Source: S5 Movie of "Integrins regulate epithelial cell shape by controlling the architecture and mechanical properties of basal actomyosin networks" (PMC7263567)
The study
The authors use the follicular epithelium of the adult Drosophila ovary, a single layer of cells around the germline, to ask what integrins do for the actin and myosin networks on the basal side of the cells (the side facing the basement membrane). They make mosaic egg chambers in which clones of cells homozygous for a null allele of mys (the βPS integrin subunit) lie beside control cells.

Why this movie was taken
It is live imaging of basal F-actin in a cultured stage 10 (S10) mosaic egg chamber, focused on the basal surface. Top panel: merge of Resille-GFP (green, cell membranes), clonal GFP (green, present in control cells, absent from mys cells) and Lifeactin-YFP under a ubiquitin promoter (red, F-actin). Bottom panel: Lifeactin-YFP alone in grey, same field. The white arrow was added by the authors. The methods give z-stacks every 30 s for up to 1 h for live imaging; no clock or scale bar is visible in the two frames seen.

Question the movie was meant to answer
How is F-actin arranged at the basal surface of mys and control cells, and how does it behave over time?

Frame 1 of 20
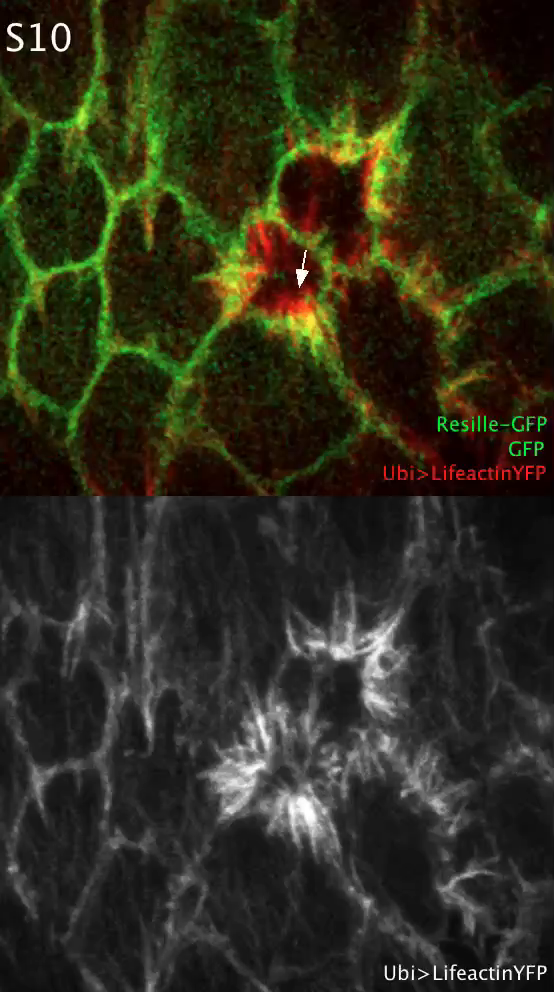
The basal side of a follicular epithelium, the monolayer that wraps the germline, is shown here where it faces the basement membrane. In wild-type follicles at this stage, other work shows that parallel actin bundles span each basal surface across the egg chamber's long axis. Integrin and talin sit at both ends of the basal myosin fibres [PMC5399299], and pulses of myosin II tense them, helping restrain the chamber's width as it grows. Removing βPS in mys clones tests what happens to this actin when that anchorage is lost, while control neighbours share the same tissue.

The controls, carrying clonal GFP, have faint, roughly aligned Lifeactin fibres across their bases and modest actin along their borders. Three adjoining cells lack clonal GFP and are most likely mys: the arrowed one, the one above it and a larger elongated one beside them. Their F-actin is concentrated at the periphery in thick, short bundles. In the arrowed cell these form a rosette that straddles the outline: many run inward from the cortex, crowding its small base, while others splay past it and overlap Resille-GFP. The outer ones are probably membrane-covered protrusions, but controls might contribute, since wild-type follicle cells also send filopodia into their neighbours [PMC7174421]. The small basal areas could reflect contraction or poor spreading without adhesion; a single frame cannot separate these, or show whether the bundles are stable.

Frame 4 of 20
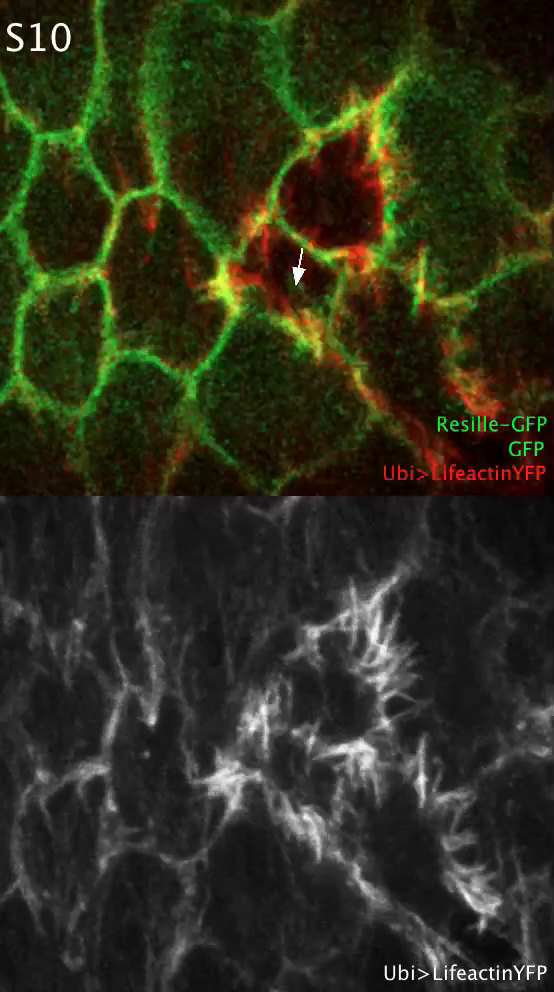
The mys cells keep rebuilding their peripheral actin, so the rosettes are dynamic arrays rather than a fixed residue of lost stress fibres. The arrowed cell's dense rosette loosens: its outward spikes thin, a set of thick bundles briefly projects from the lower cortex into the middle of its base, and the actin then regroups into clusters at the cell's corners and along one border. The upper mys cell meanwhile widens, its clear base growing by about half before giving back part of that, and it ends rounder. Its spikes rearrange to fringe the side facing a large control neighbour, and short bundles also point inward from its border with the third cell. The border between the upper and arrowed cells stays comparatively smooth.

Without βPS anchorage, actin probably polymerises and bundles at the cortex in short-lived arrays that fail to grip the matrix, whether they push membrane outward or extend across the cell's own base. Myosin pulling or slight shifts in focal plane could add to the changes in basal area.

Controls keep faint aligned fibres and more stable outlines. The elongated third mys cell carries shifting spikes along its far edge, so the same behaviour runs through the clone.

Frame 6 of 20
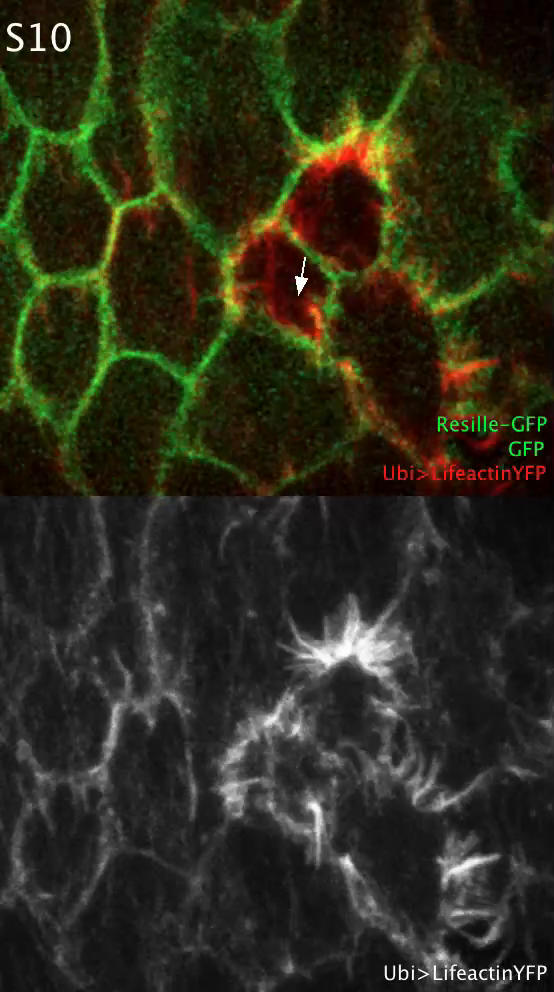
The upper mys cell shifts its actin around its perimeter and contracts as it does so, so assembly is polarised from moment to moment but not locked to one side. Its spikes first line the edge facing the large control neighbour, then gather toward one end of that edge, and finally form a dense fan at the corner where control cells meet. Its clear base shrinks by about a fifth as the fan forms. Lifeactin fills the fan's base inside the mys cell and its tips overlap Resille-GFP, which makes it likely, though not certain, that the mys cell builds these membrane-covered protrusions.

The arrowed cell does the opposite: its clear base broadens by roughly 40% as its corner clusters disperse into shorter peripheral spikes and one thick bundle. Thin bundles also cross its base, and one briefly crosses the upper cell's, so losing βPS does not abolish internal bundles, though they look sparse. The third mys cell widens more modestly and keeps remodelling spikes along its far edge.

Neighbouring mys cells changing area in opposite directions are hard to explain by a focus shift and suggest that each contracts on its own schedule. Probably, local actin nucleation and bundling switch on at new sites while older arrays, lacking integrin grip, collapse. Control outlines and fibres change much less, arguing against a tissue-wide disturbance.

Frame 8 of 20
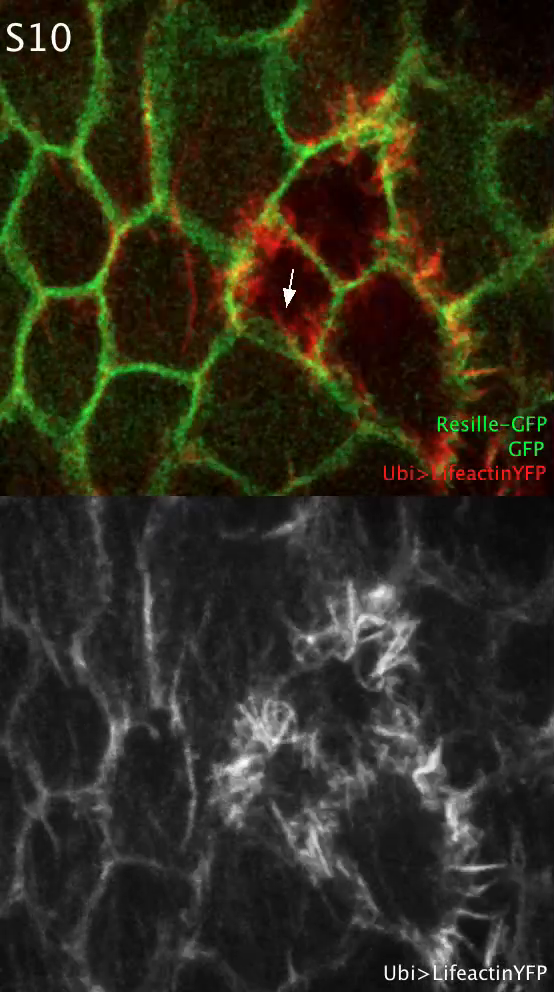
The mys arrays lose their coherent arrangement: fans break into separate, bent bundles, as expected if actin can push membrane outward but cannot keep it anchored. The upper cell's fan first tilts sideways, then splits into crossed and curled spikes. Its base is narrowest while the fan is still compact and re-expands by about a third as the fan breaks up, turning from rounded to angular. The arrowed cell meanwhile builds a dense fringe along its border with a control, mostly just inside its own outline with finer spikes reaching past it. This then divides into two tufts, one containing a looped bundle. Its thick bundle from before is gone, replaced by a tangle along the opposite border.

Bending probably reflects retracting protrusions that fold, or bundles buckling as they grow against membrane; actomyosin pulling at their roots could also contribute, and would fit the changes in area.

The third mys cell spreads its spikes along its far edge. Resille-GFP is briefly convoluted at the vertex the three mys cells share, then forms straight borders again. By the end the longest spikes face controls, while the shared mys borders carry weaker, shorter actin. Controls keep long, straight, aligned fibres, some now brighter, and the control beside the arrowed cell's fringe shows a passing rise in diffuse basal Lifeactin, so their actin is not static either.

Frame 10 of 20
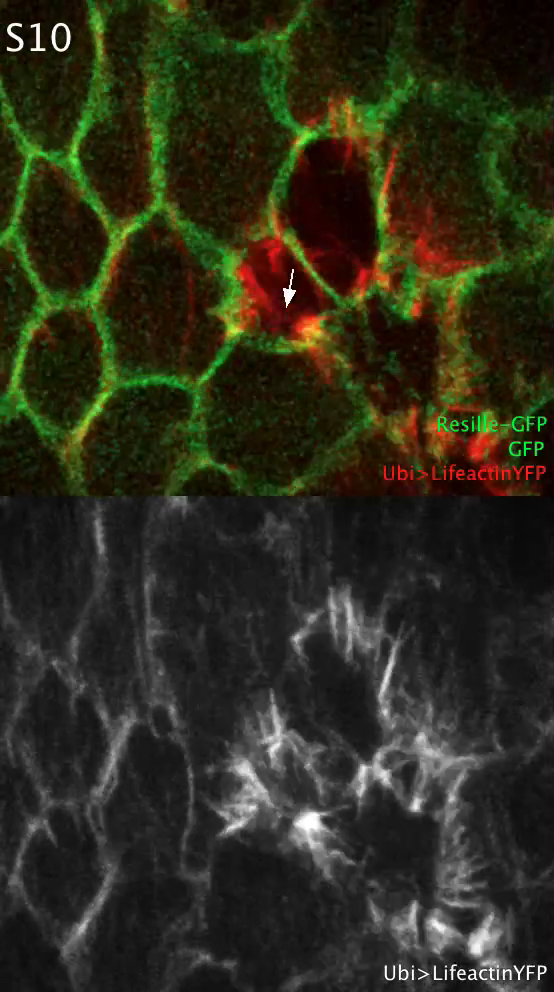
The mys cells can still gather actin into straight, ordered bundles, but only briefly, and their bases now change in opposite directions. The upper cell replaces its curled spikes with a near-parallel tuft at one end and a long, straight bundle running along its edge with a control neighbour. Its base relaxes into a smooth-edged oval, over a fifth larger than before and the widest so far. The arrowed cell condenses the actin near the third mys cell into a bright focus with radiating spikes, and thick bundles persist on its opposite side. Bundling or myosin-driven clustering could draw filaments together this way.

The third mys cell changes most. Lifeactin first rises across its base and at its corner near the upper cell. Then the interior clears, the outline turns ragged, Resille-GFP patches appear within it, and the clear base drops to less than half its earlier area. Actin accumulation followed by loss of basal area is what a contraction would produce, but myosin is not imaged. Folding membrane, or neighbours spreading over the base as controls do in the companion movie of mys clones, could give the same picture, as could a focal shift.

Strong actin now also forms where the upper and third cells meet, so the bias toward control-facing borders is not fixed. Control outlines remain comparatively stable, though one bright fibre fades.

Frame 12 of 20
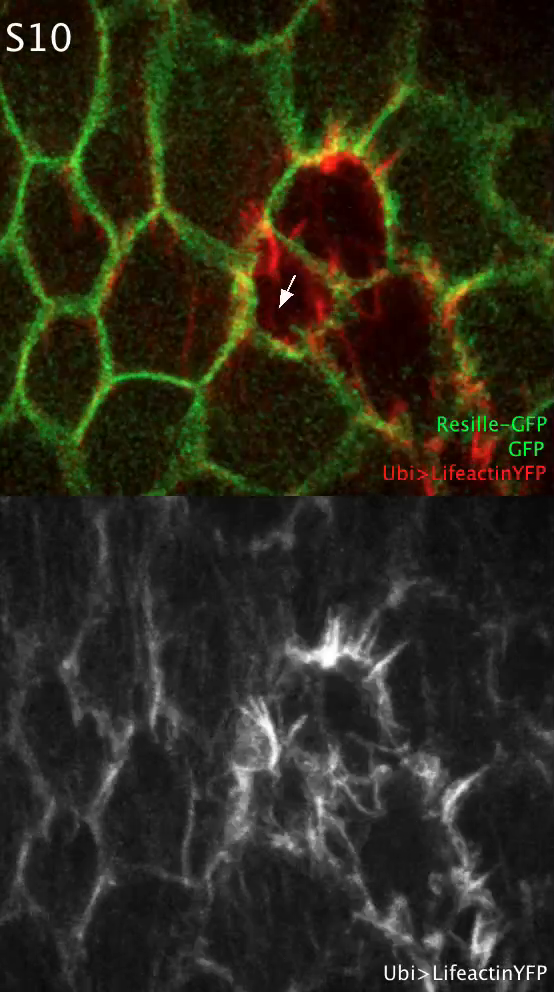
The mys cells reverse large changes in basal shape and actin within a frame or two, so none of these arrangements is being locked in place. The third mys cell loses its ragged outline and internal Resille-GFP patches and regains its full, clear base at once. Its base was therefore only transiently contracted, folded or overlapped, though a focal shift remains possible.

The arrowed cell's bright focus breaks into loose spikes and then thin, wavy strands along the borders between mys cells. On its opposite side, scattered bundles gather at one corner into a comb that is rooted inside the cell and reaches past its outline toward a control neighbour. The upper cell's tuft splays, then shortens into a dense actin band bearing short outward spikes, while its long lateral bundle shortens to a single oblique spike and its base narrows again. A small actin whorl forms on its base and largely vanishes by the next frame.

The band probably reflects retraction of protrusions or new assembly at their roots, and myosin could help compact it. By the end bright actin again favours control-facing edges, while control outlines barely change.

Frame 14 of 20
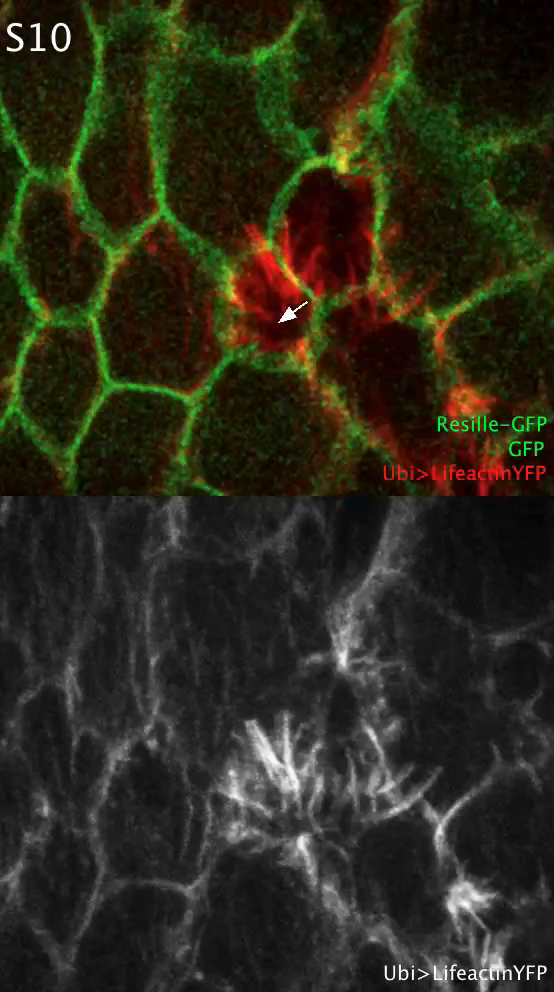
The mys cells shift much of their strongest actin to the borders they share, and many bundles there point into the cells' own bases, so bundle formation does not require a control neighbour. The wavy strands give way to straight spikes, sparse at first and then a dense row running from the shared border into the middle of the upper cell's base. The simplest reading is that they grow from the upper cell's own cortex. Some may instead rise from the arrowed and third cells beneath it; ownership is unclear because all three lack clonal GFP.

The arrowed cell's corner fan persists and thickens. Its stout bundles run from that corner deep into the base, with shorter tips past the Resille-GFP outline, so some bundles outlast the quick turnover elsewhere. The upper cell's dense band shrinks to a tuft, then a small focus, while its base becomes slightly narrower with little change in area. The third cell extends spikes beneath a control at one corner and forms a starburst on its far edge.

Actin also widens along the control border meeting the upper cell's tip, perhaps from pulling, mys protrusions or a focal shift. Elsewhere, a control cell briefly brightens forked bundles, but control outlines hold.

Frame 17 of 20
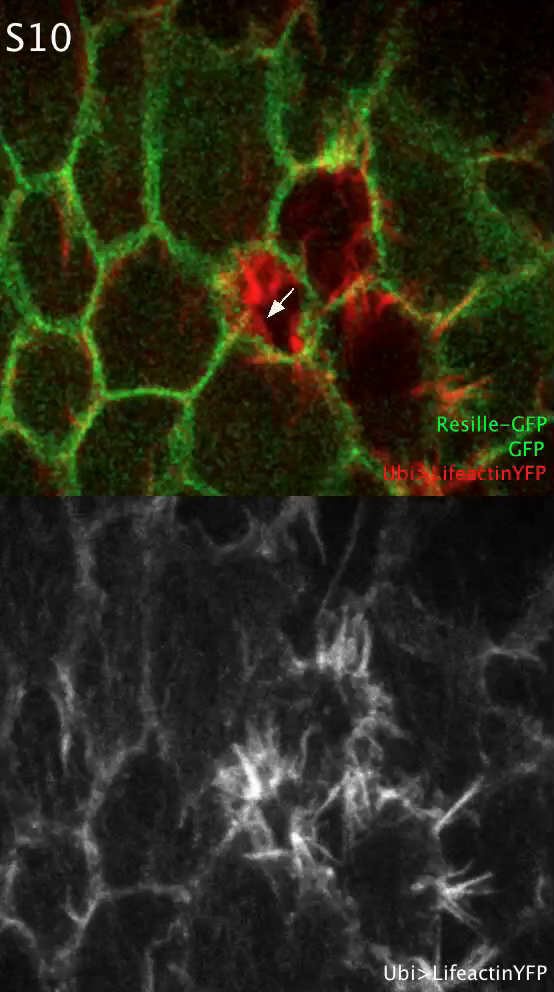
The mys cells reorganise even their longest-lived bundles, so thick bundling slows turnover without replacing integrin anchorage. The arrowed cell's corner fan thins to a few stout, straight bundles that hold for two frames, lying mostly inside the cell and pointing at the middle of its base. They then compact into a dense clump with short spikes, in which one straight bundle survives, while actin gathers at the opposite corner. The cell's clear base shrinks by about a third in the same step, so retraction or myosin pulling on the bundles could explain the clump; crosslinking probably stiffened them before.

The dense row along the shared mys borders breaks up. The upper cell's base shrinks, with Resille-GFP and actin crowding in from its mutant neighbours' side, then re-expands and tapers between them, while a tuft of near-parallel, Resille-GFP-overlapping spikes forms at its opposite end. The wide actin on the control border beyond that tuft shrinks to a thin strand, so it was transient.

The third cell's far-edge starburst becomes a fan, then radiating spikes again, suggesting that one site can repeatedly nucleate protrusions. A straight bundle persists along a nearby control border, its owner unclear. A control beside the clone shows a brief, fine-textured rise in basal Lifeactin that soon fades; wild-type basal F-actin pulses in other work [PMC4759631], so this is probably normal activity. Control outlines mostly hold.

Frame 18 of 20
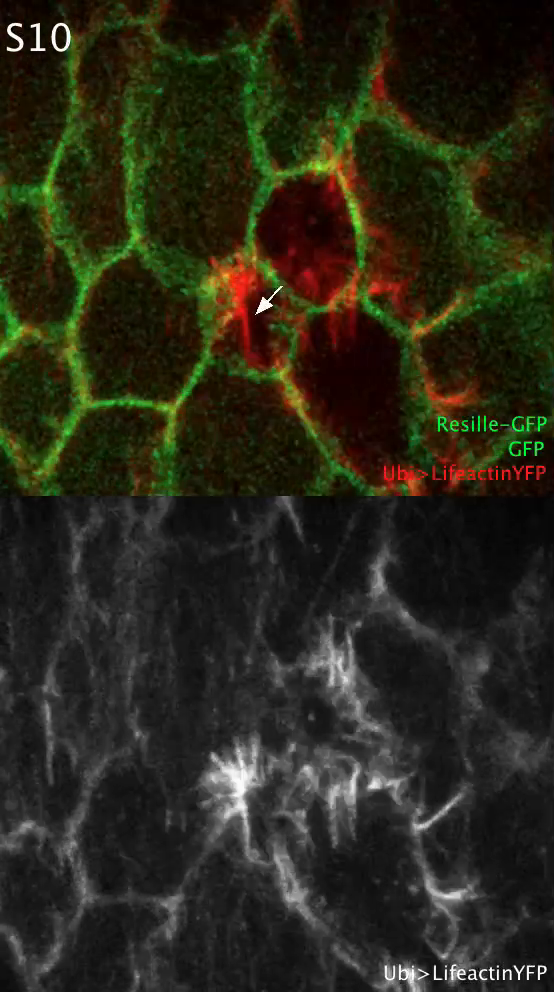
The arrowed mys cell opens its clump back into a rosette within one frame, so the clump was not an end state: the same corner can nucleate protrusions again. Fine spikes now radiate from one bright focus, their outer tips overlapping Resille-GFP beyond the cell outline. A single straight bundle runs from this focus across the base and hooks at its far end, while the actin at the opposite corner is largely gone. βPS loss therefore still permits a long internal bundle, but not the regular parallel array; crosslinking or myosin may be aligning filaments here without matrix anchorage.

The third cell's starburst collapses into curved bundles along its control border, probably retracting or folding protrusions, while the straight bundle nearby persists. Where it meets the upper cell, its short spikes become a comb that points into the third cell's own base, so this actin extends from the cortex toward the cell's middle rather than under a neighbour. The upper cell's base widens slightly and rounds as its end tuft spreads down the control-facing side. Actin also strengthens along the third cell's long border with the control below, though a focal shift could contribute. Control outlines largely hold.

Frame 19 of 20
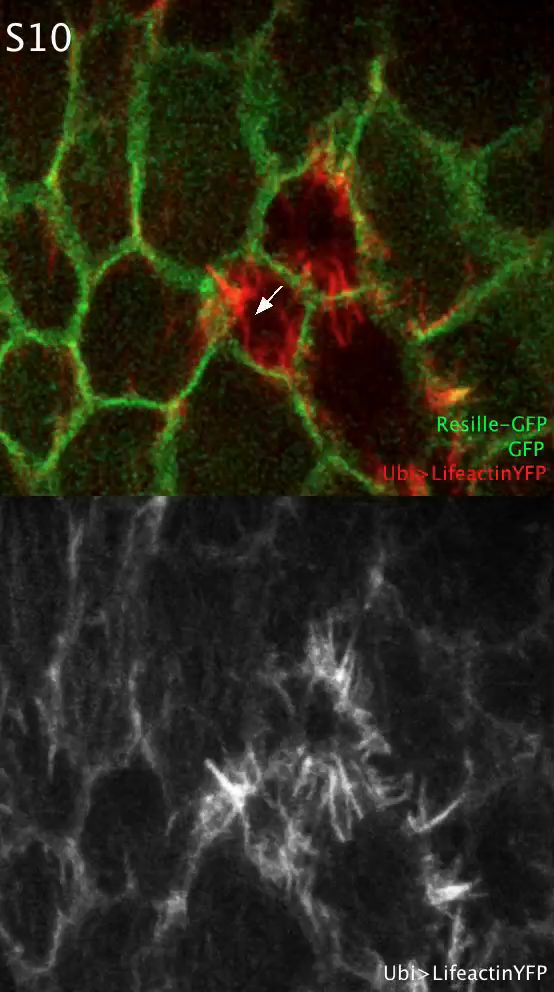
The arrowed mys cell takes its rosette apart as fast as it built it, so the corner nucleates protrusions repeatedly but does not hold them. Most fine spikes disappear or merge, leaving one thick, straight bundle pointing outward from the bright focus; crosslinking of neighbouring filaments could produce this. The hooked internal bundle gives way to a loose, branching meshwork toward the opposite corner, so that alignment was short-lived. The cell's clear base meanwhile grows by more than half, as if a contraction had relaxed or overlapping membrane had withdrawn.

Where the upper and third cells meet, the comb spreads into longer, splayed spikes that reach into the bases on both sides of the border, probably by new elongation at a site that stayed active. The upper cell's end tuft sharpens into straight spikes as its base narrows, opposite to its arrowed neighbour. The third cell's curved far-edge bundles condense into a bright wedge overlapping Resille-GFP, consistent with a folded or retracting protrusion. The nearby straight bundle outlasts these changes but bends and gains short spikes at one end.

Actin along the third cell's long control border weakens again, so that rise was transient or focal. Control outlines mostly hold.

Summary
Follicle cells attach to the basement membrane through integrins; from other work, these anchor parallel basal actin bundles that myosin tenses to restrain egg-chamber width. Here control cells keep faint, roughly aligned Lifeactin fibres and fairly stable outlines, while at least three mys cells lack that array and concentrate F-actin at the cortex in bundles that splay outward past the outline and also project inward across their own bases. The rosettes of frame 1 regroup by frame 4, and by frame 6 the upper cell gathers its actin into one fan. That fan breaks into bent bundles by frame 8 and is a dense band with short spikes at frame 12. Bundles run inward from shared mys borders at frame 14, and the arrowed cell's longer-lived corner bundles compact by frame 17. They open into a rosette at frame 18 that is mostly gone at frame 19. Mys bases also narrow and re-expand, often out of step with each other: the third cell loses over half its clear base by frame 10 and regains it at frame 11. There is no lasting shrinkage across the movie. Probably, polymerisation and bundling build these arrays at the cortex, but without βPS they cannot hold. The movie shows no clock. At 30 s per frame it would last about 10 minutes, but the actin changes as much in one frame here as in two to four frames of the companion S10 Lifeactin movie, so the true spacing may be a minute or two.

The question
The movie answers this partly. The arrangement is clear: control bases carry faint aligned fibres, whereas mys cells carry bright cortical bundles, some overlapping Resille-GFP outside the cell outline (frames 1, 6, 17) and others pointing into the medial region (frames 3, 14–16, 18–19). In the arrowed cell the inward share dominates from about frame 12. The behaviour is also clear in kind: mys bundles form, fan, bend, cluster and disperse, often within a frame, while control fibres change less (the frame-to-frame correlation of the Lifeactin pattern is about 0.5 over the clone and 0.8 over controls). Internal bundles are disordered rather than absent. Less certain are the direction of growth of each bundle, ownership at some borders, exact lifetimes, and whether myosin or focal shifts contribute. One small clone cannot show how general this is, and myosin and integrin were not imaged.

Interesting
1. Bundles re-form at the same places, including the arrowed cell's corner (frames 11–19) and the third cell's far edge. Local nucleators such as Ena or formins may persist there; in wild-type follicle cells Cdc42 controls intercellular filopodia [PMC7174421]. Moderately sure of the recurrence, unsure of the cause. Test: image tagged Ena or Dia with Lifeactin, then knock them or Cdc42 down in clones.

2. Bundles project both beyond the outline and into the cells' own bases, and form where mys cells meet (frames 14, 19). Lost adhesion within the cell, rather than contact with a normal neighbour, may therefore suffice. Fairly sure of the location, less of ownership, since controls spread over mys bases in a companion movie and could supply some Resille-GFP overlap. Test: label single mutant cells with a membrane marker and compare large clones' interiors with their edges.

3. The upper cell's base contracts and re-expands repeatedly, smallest in frames 1, 7 and 16 and largest in frame 9. Unanchored myosin pulses could drive this: in the companion Sqh-mCherry movie, basal area in two mys cells tended to fall as myosin rose. Here, frame-to-frame changes in area do not clearly follow bright actin, and protruding neighbours or focus could contribute. Low to moderate confidence. Test: image Sqh, Lifeactin and Resille together in full z-stacks and inhibit Rok.

